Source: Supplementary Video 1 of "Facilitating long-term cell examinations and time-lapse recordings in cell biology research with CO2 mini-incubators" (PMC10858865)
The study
The authors built a six-well aluminium mini-incubator that sits on an inverted microscope stage. A water jacket sets the temperature (37 °C), and humidified 5% CO2 is supplied under feedback control. They test cultures of VERO and MDA-MB-231 cells in it, using a standard incubator as the comparison in several assays.

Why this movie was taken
It is the time-lapse test of the device with MDA-MB-231 cells, a human breast cancer line established from a pleural effusion. One well, a single field, was filmed inside the mini-incubator. No drug treatment, fluorescent marker or stain is described for this recording; it is a colour transmitted-light image with a pinkish background (the contrast method is not stated). There is one panel. The methods give one image every 5 min for about 4 days; the spacing of the frames in this file may differ. The printed clock (apparently h:min:s) runs from 00:30:00 to 87:49:00. Scale bar 50 µm.

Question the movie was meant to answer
How do the shape, position and number of MDA-MB-231 cells change, if at all, over several days in the mini-incubator?

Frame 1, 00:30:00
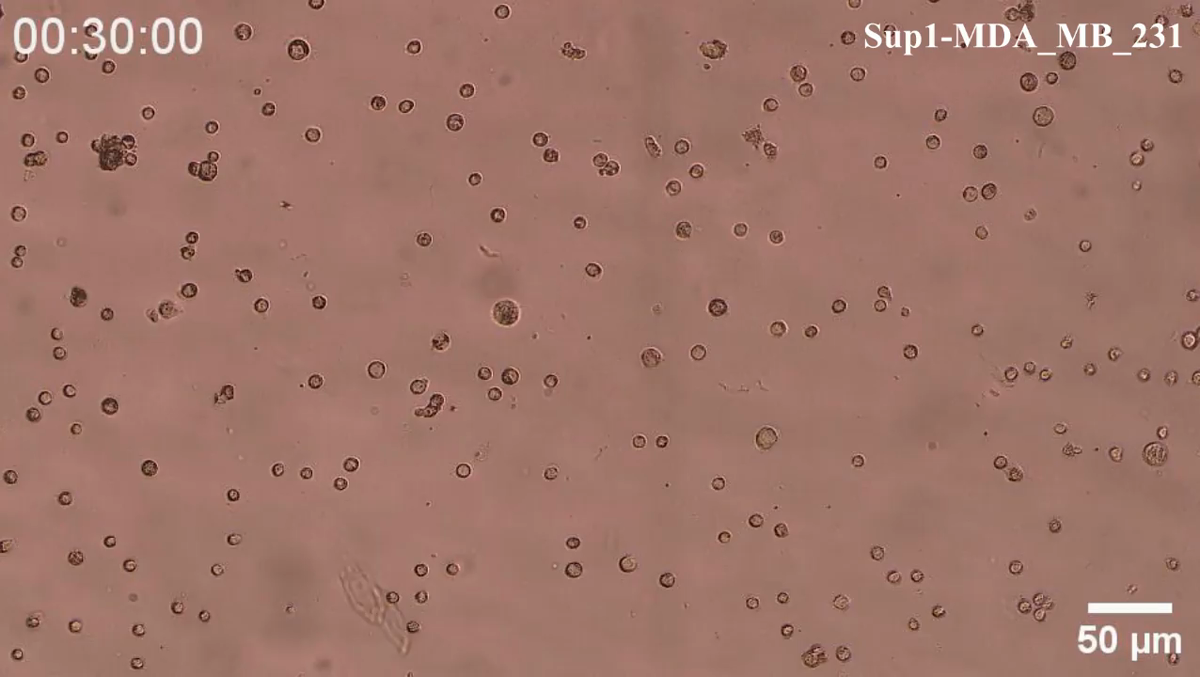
These are MDA-MB-231 cells, a mesenchymal-like human breast cancer line, and they appear to be at the start of re-attachment after plating. Nearly all are separate, rounded cells with sharp, refractile edges, as expected when cortical actomyosin tension holds a detached cell round. The recording's history before this frame isn't given, so recent seeding is my inference.

In culture, such cells normally bind matrix proteins adsorbed to the plastic through integrins. Adhesions then link to actin, Rac- and Arp2/3-driven protrusions flatten the cell, and it becomes spindle-shaped and migratory. The line has little E-cadherin, so its cells tend to move individually rather than as sheets. They round up again to divide, typically about every 30 to 40 hours, so four days could include two or more divisions if warmth, pH and humidity hold.

Here, only a pale, elongated pair or small group near the lower left looks already flattened. A few dark, granular clumps are probably incompletely dissociated or dying cells with debris, and the few much larger round cells may be polyploid or near mitosis. Roundness alone can't separate living unspread cells from dead ones; the coming test is whether they spread, move and multiply.

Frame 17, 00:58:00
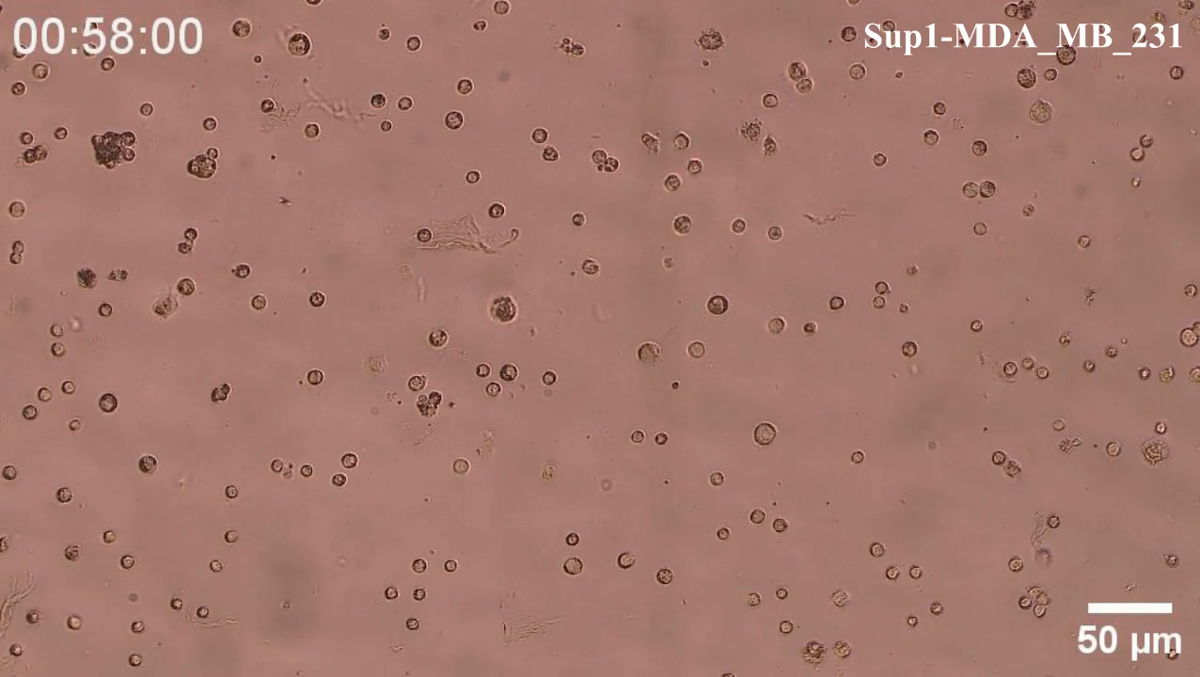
Most MDA-MB-231 cells are still in the rounded, pre-spreading state. Nearly all keep their refractile outlines and their spacing relative to neighbours, so they have settled, perhaps held by early integrin contacts, but firm adhesion isn't shown and no migration or division is evident.

A minority are changing. The cell cluster beside the large dark clump has drawn into a more compact mass, consistent with cell-cell adhesion and cortical contraction. One pale, granular cell at left has become irregular and may be starting to spread. At least two isolated round cells, left of centre and nearer the middle, have lost their sharp rims and turned faint and granular without clearly widening. That could be early flattening, but loss of membrane integrity fits at least as well.

The earlier "flattened" pair should be reinterpreted: it was gone by 00:46 while similar pale fibrous sheets appeared elsewhere, so it was probably loose matrix or cell remnants, not adherent cells.

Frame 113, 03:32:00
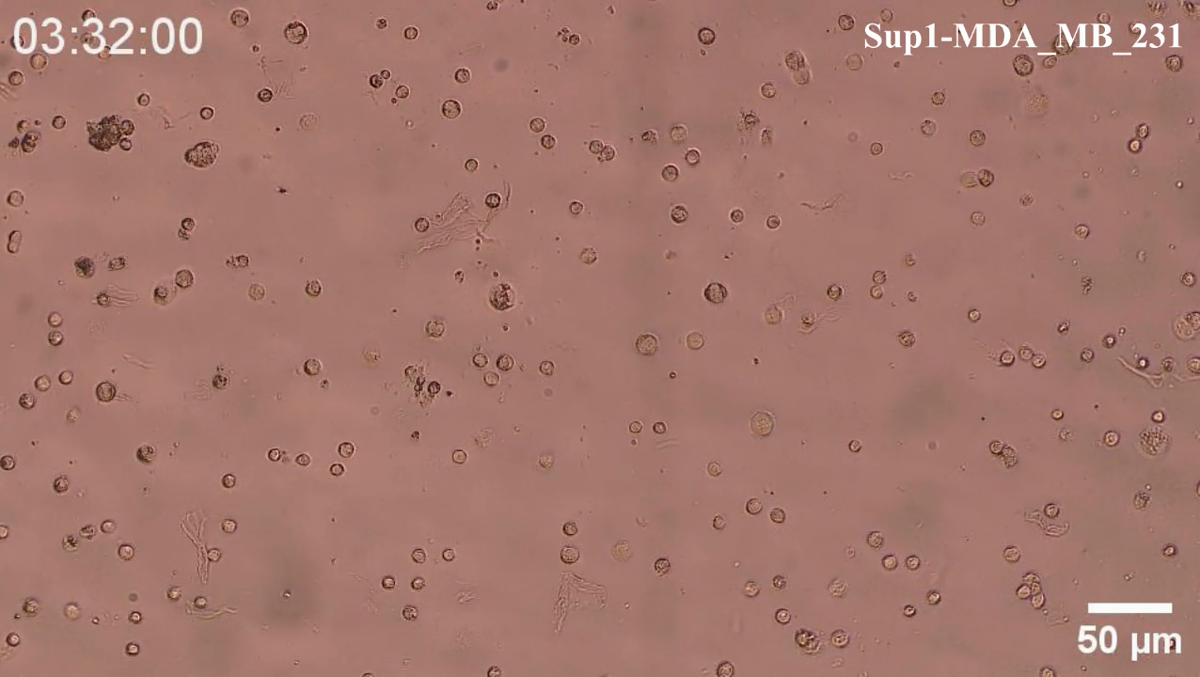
The MDA-MB-231 population still hasn't polarised after about two and a half more hours, although many cells have probably begun to flatten. Almost every cell remains round and keeps its place relative to its neighbours, with no lamellipodia, spindle shapes or clear divisions. Refractile rims fade across the field, however, and the cells that fade most also widen by roughly a tenth. That fits a thinner cell bending less light better than general membrane leakage. Leakage remains possible for individuals, such as the large, now pale and granular round cell right of centre. In other work this line is already spreading within 30 minutes on matrix-coated glass (PMC5274681), so adhesion here is probably delayed, perhaps by harvest damage, cold or unsettled pH.

Other changes are local. One isolated left-hand cell becomes ragged and granular late in the interval, probably by blebbing or dying. The small cluster left of centre loosens, whereas a touching pair at the far left draws into one capsule-like outline, perhaps by cell-cell adhesion.

The pale, irregular cell I thought might be spreading became compact and round by 01:32, so that reading was wrong. Most fibrous sheets drift in and out, but one left of mid-field has stayed since 00:46 with round cells against it, so loose material has probably settled there.

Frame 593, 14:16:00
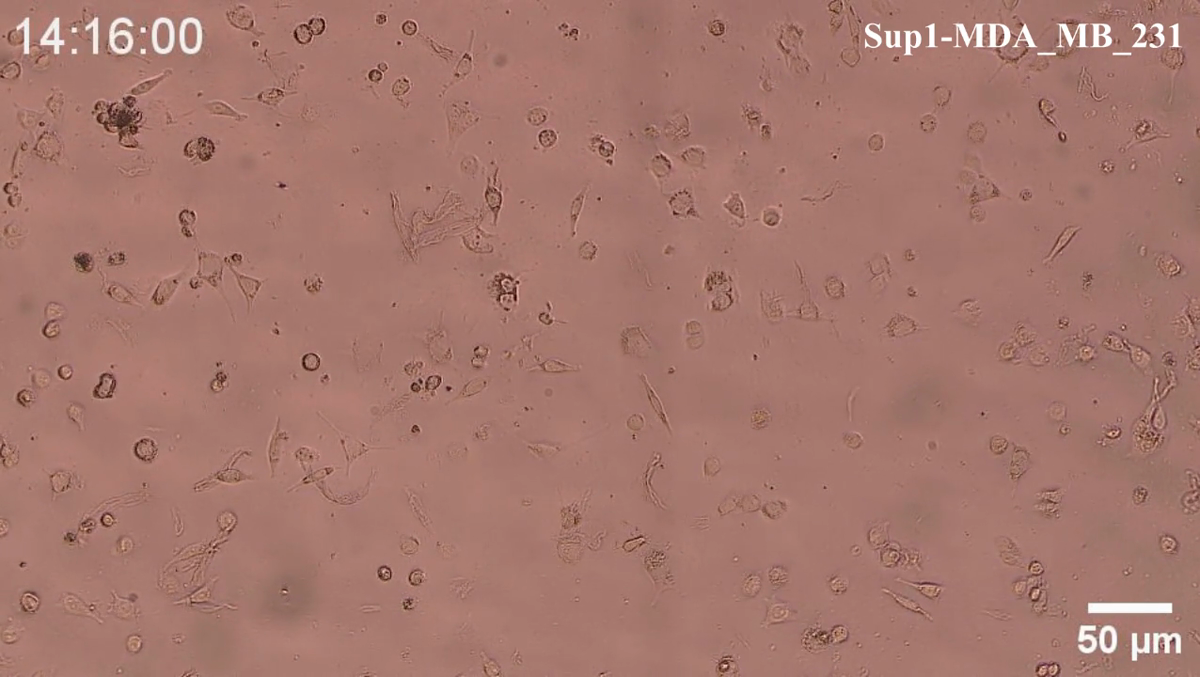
The MDA-MB-231 cells have now engaged the substrate, so adhesion was delayed rather than failed. Around 05:14 to 07:06 the first round cells become angular, and by 14:16 many are flattened spindles, triangles or stellate cells with thin processes. This fits integrin adhesions finally supporting actin-driven protrusion, with contractility then pulling the cell into a polarised, mesenchymal form. Displacement is still modest, so this is mostly spreading. One left-hand cell that was pale, granular and round at 03:32 became a branched, spread cell, which supports flattening as the usual meaning of paleness.

The first divisions also appear. A far-left spindle, drawn out by 10:04 and still spread at 13:48, is two touching round bodies by 14:16, and another touching pair lies left of mid-field. Two more left-hand cells widened and became angular by 12:24, then contracted with sharp outlines by 14:16, one of them two-lobed, so they are probably following.

The response is uneven. Many cells stay round, and most dark granular bodies barely change and may be dead. One of them at the upper left, however, flattened into a broad granular cell by 12:14, so darkness alone doesn't mean death. The far-left pair stays in contact as it flattens.

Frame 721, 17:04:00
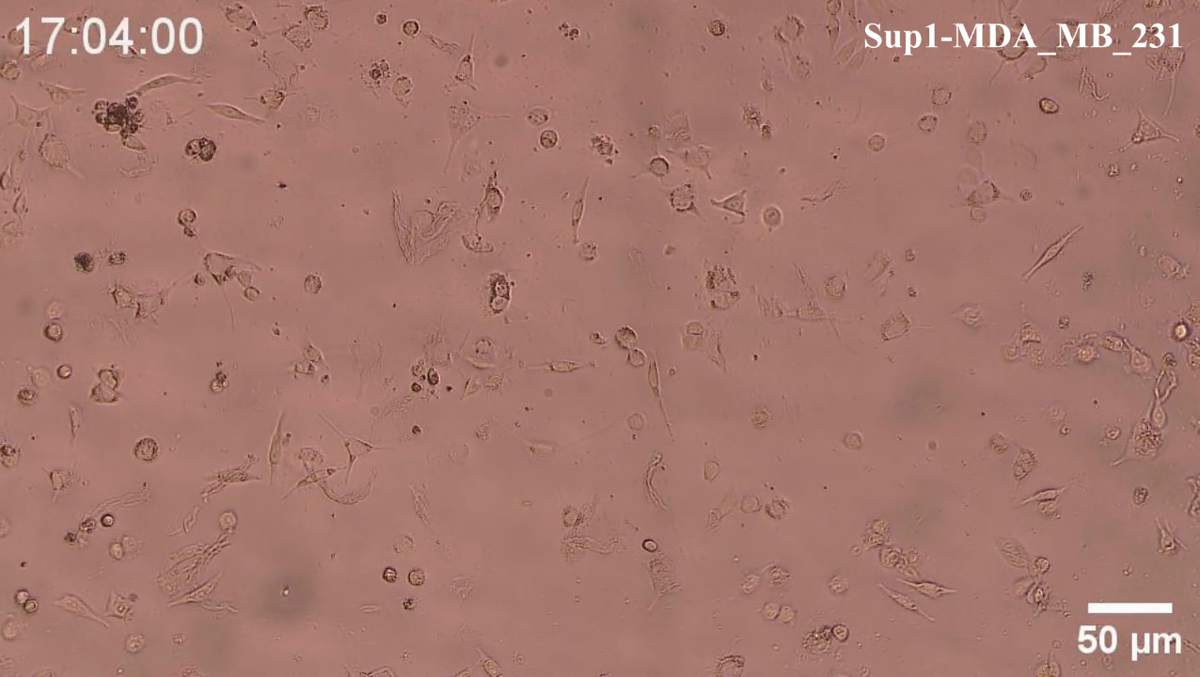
The MDA-MB-231 cells are now completing more mitoses, so the culture is proliferating as well as spreading. The two left-hand cells I left open at 14:16 were dividing: the two-lobed one resolves into a touching pair by 14:44, and the round one splits over the same interval. Both pairs begin flattening within about an hour. A spread, triangular cell beside the branched left-hand cell then repeats the sequence, rounding by 15:40, becoming two-lobed by 16:08 and lying as two small cells by 16:36. Left of mid-field, a tapered cell still spread at 14:44 draws in by 14:52, furrows by 15:30 to 15:48 and is two angular cells by 16:08. Near mid-field, another flattened cell rounds by 16:08 and is a pair by 16:36.

Such cells normally dismantle adhesions and stiffen their cortex to make room for the spindle, then an actomyosin ring pinches them apart and the daughters rebuild adhesions. Several divisions so close together may reflect cell cycles released by attachment, though this is a guess.

Elsewhere, spindles lengthen and two left-hand cells move into contact. The dark clump itself barely changes, although a living, spread cell lies at its base. Many round cells remain unspread.

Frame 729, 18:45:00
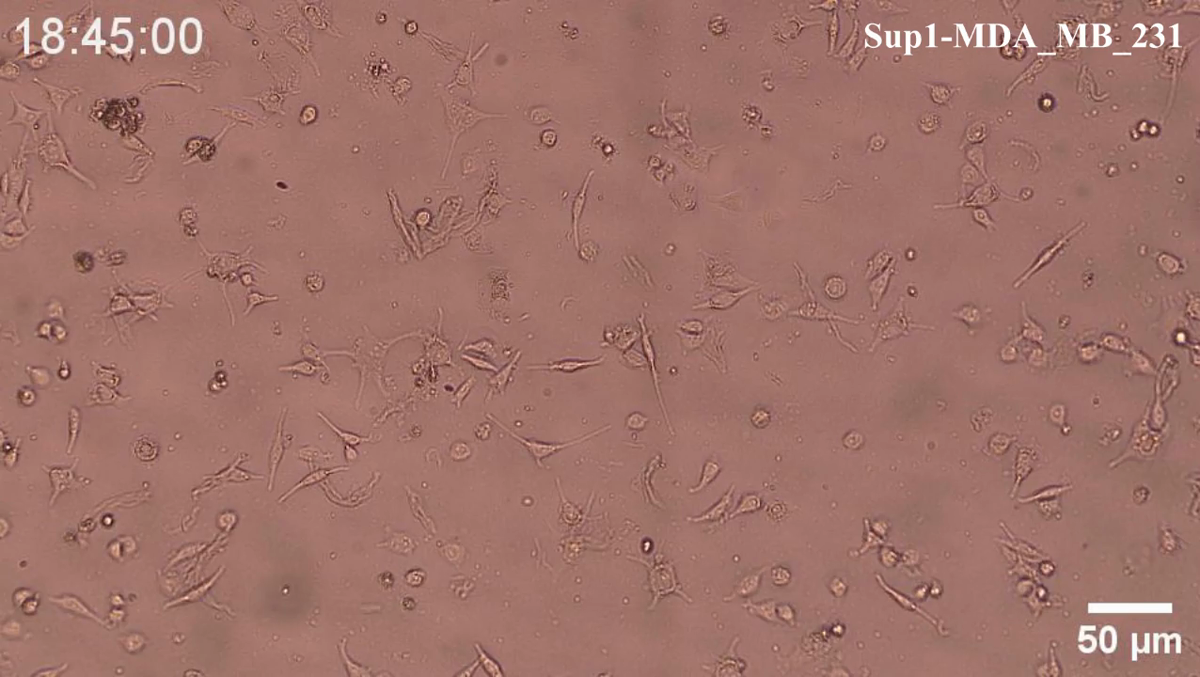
The MDA-MB-231 cells are moving further from attachment into the spread, polarised state, while some continue to divide. A small round cell beside the branched left-hand cell has become triangular with fine processes. To its lower right, two small angular cells have tapered, and a very thin neighbour now extends long arms, one touching them. Mid-field, a faint cell has become a long bipolar form. Sharper focus exaggerates some outlines, but these shape changes fit Rac-driven protrusion, maturing adhesions and contractile elongation.

At upper right, a broad, granular triangular cell stays in place with long tails, and the pale round cells that surrounded it now look tapered or teardrop-shaped, so this group is spreading rather than dividing. Nearer the upper middle, a cell that had drawn in by 17:04 is now a tight group of small, sharp-edged bodies, probably new daughters, although retraction remains possible. A pale round cell at upper left has become sharply refractile, perhaps rounding for mitosis.

The dark two-lobed pair at upper left now has processes on both sides. Either it is alive and spreading, further weakening my suggestion that dark granular bodies are dead, or another cell has crawled beneath it. Left of centre, a dense dark cell has become a faint granular patch, by lysis or flattening.

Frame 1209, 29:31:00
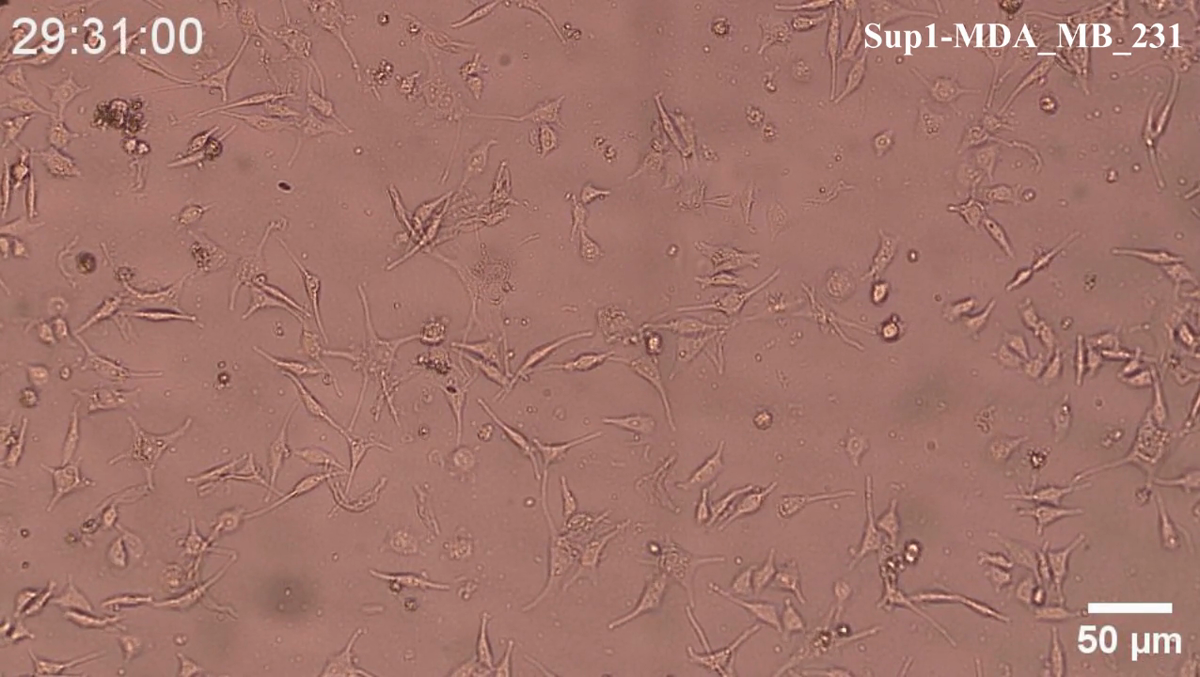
The MDA-MB-231 culture is now in sustained growth: cells repeatedly round up, divide and re-spread, while late attachers join the adherent population. The bright round cell I suspected of mitosis at upper left is replaced by two angular cells by 20:31. Nearby, the large tailed cell rounds by 27:39 and two smaller spread cells lie in its place at 29:31. The branched left-hand cell contracts to a lobed cluster at 22:23, then spread cells reappear beside a granular body by 24:05, so division is likely but not certain. Such re-spreading within about two hours suggests that adhesion machinery is readily rebuilt.

Some round cells were simply slow: one at left becomes stellate, and another draws out into a long spindle. Spindles now overlap or touch but form no sheet, consistent with weak E-cadherin adhesion.

The upper-left dark body stays compact while its processes persist, favouring a living cell beneath an inert one. Other dark bodies remain unspread.

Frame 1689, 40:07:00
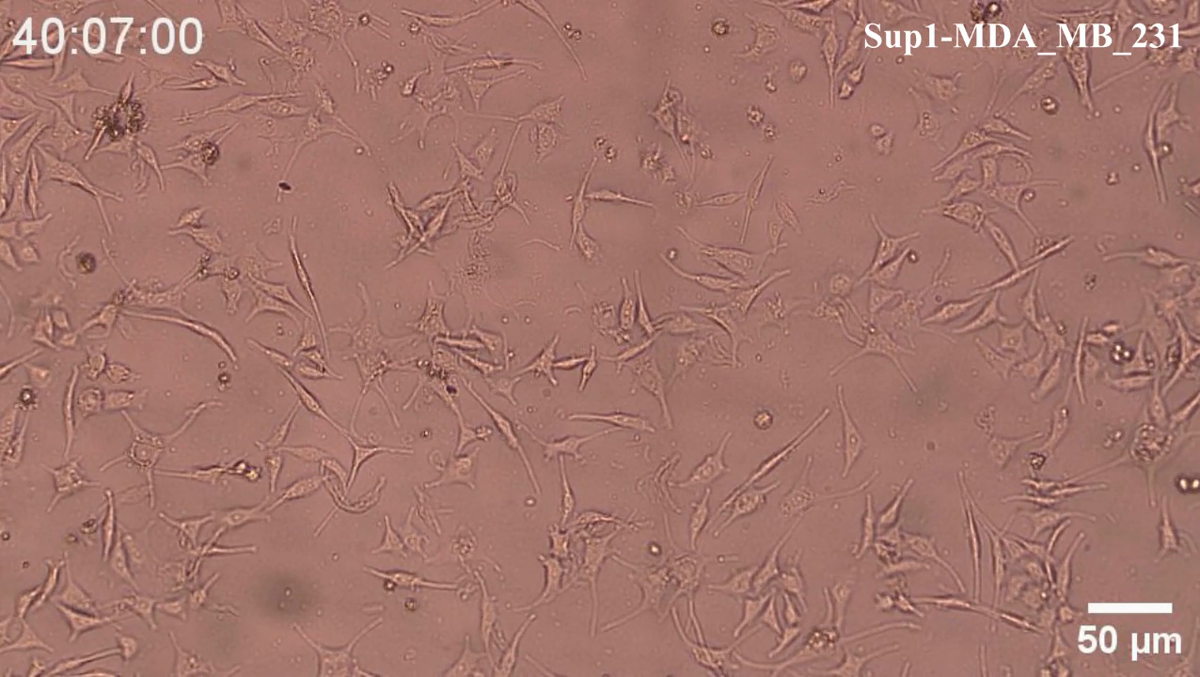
The MDA-MB-231 population keeps growing through divisions that recur in different places at different times, so its gaps fill with individually spread cells. Near mid-field, a broad granular cell becomes a bright, rounded pair by 32:57, when two more pairs are visible nearby; two tapered cells occupy its place by 40:07. At left, a spread cell carrying dark granules and its branched neighbour are both flat at 36:31, draw in by 36:51, are two bright pairs by 37:19 and have flattened again by 38:15. A complete round of de-adhesion, cytokinesis and re-adhesion thus takes under two hours. The dark granules travel to the cell's edge and then stay with one daughter, suggesting attached debris. Below them, another flattened granular cell is two bodies by 38:23, and the cell just above that one is replaced by two compact cells by 40:07. Bright pairs at the right suggest divisions are continuing.

Between divisions, motility is modest. One left-hand spindle lengthens and curves while its neighbourhood persists, consistent with protrusion outpacing rear retraction. Cells at the right are crowding and overlapping, but still form no sheet.

At upper left, tapered processes now project from the dark clump, probably from living cells around or beneath it. A round mid-right cell remains unspread, so recovery is incomplete.

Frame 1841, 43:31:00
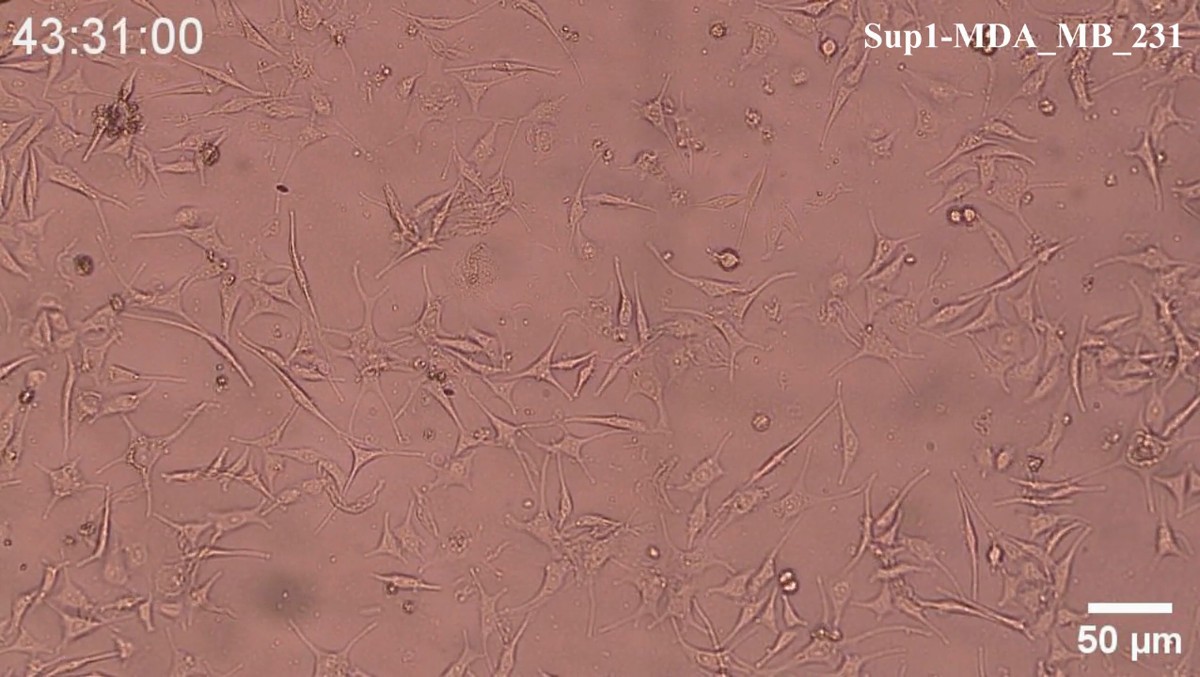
The MDA-MB-231 cells keep cycling out of step, and single divisions can now be timed. At lower right, the broad, flat cell beside a small dark body is still spread at 41:49, draws in by 41:59 and is a refractile sphere from 42:07 to 42:55. It is pinched by 43:03, two bodies by 43:13, and the daughters are already dimming and flattening by 43:31. Rounding to furrow therefore takes about 55 minutes, plausible for spindle assembly and chromosome segregation. A cell nearer the lower middle is quicker, still flat at 42:55 and furrowed by 43:23. At upper right, another flat cell is a sphere by 42:55 and a touching pair by 43:31.

The bright pairs at the right at 40:07 have lost their spherical form by 40:43, and angular cells occupy the edge site soon after, supporting my reading of them as new daughters re-forming adhesions. Near mid-field, a spread cell has rounded but keeps thin tails, probably retraction fibres that will guide re-spreading.

Non-dividing spindles mostly extend or bend in place. The large granular cell at right keeps its processes but stays undivided, perhaps stressed or multinucleate.

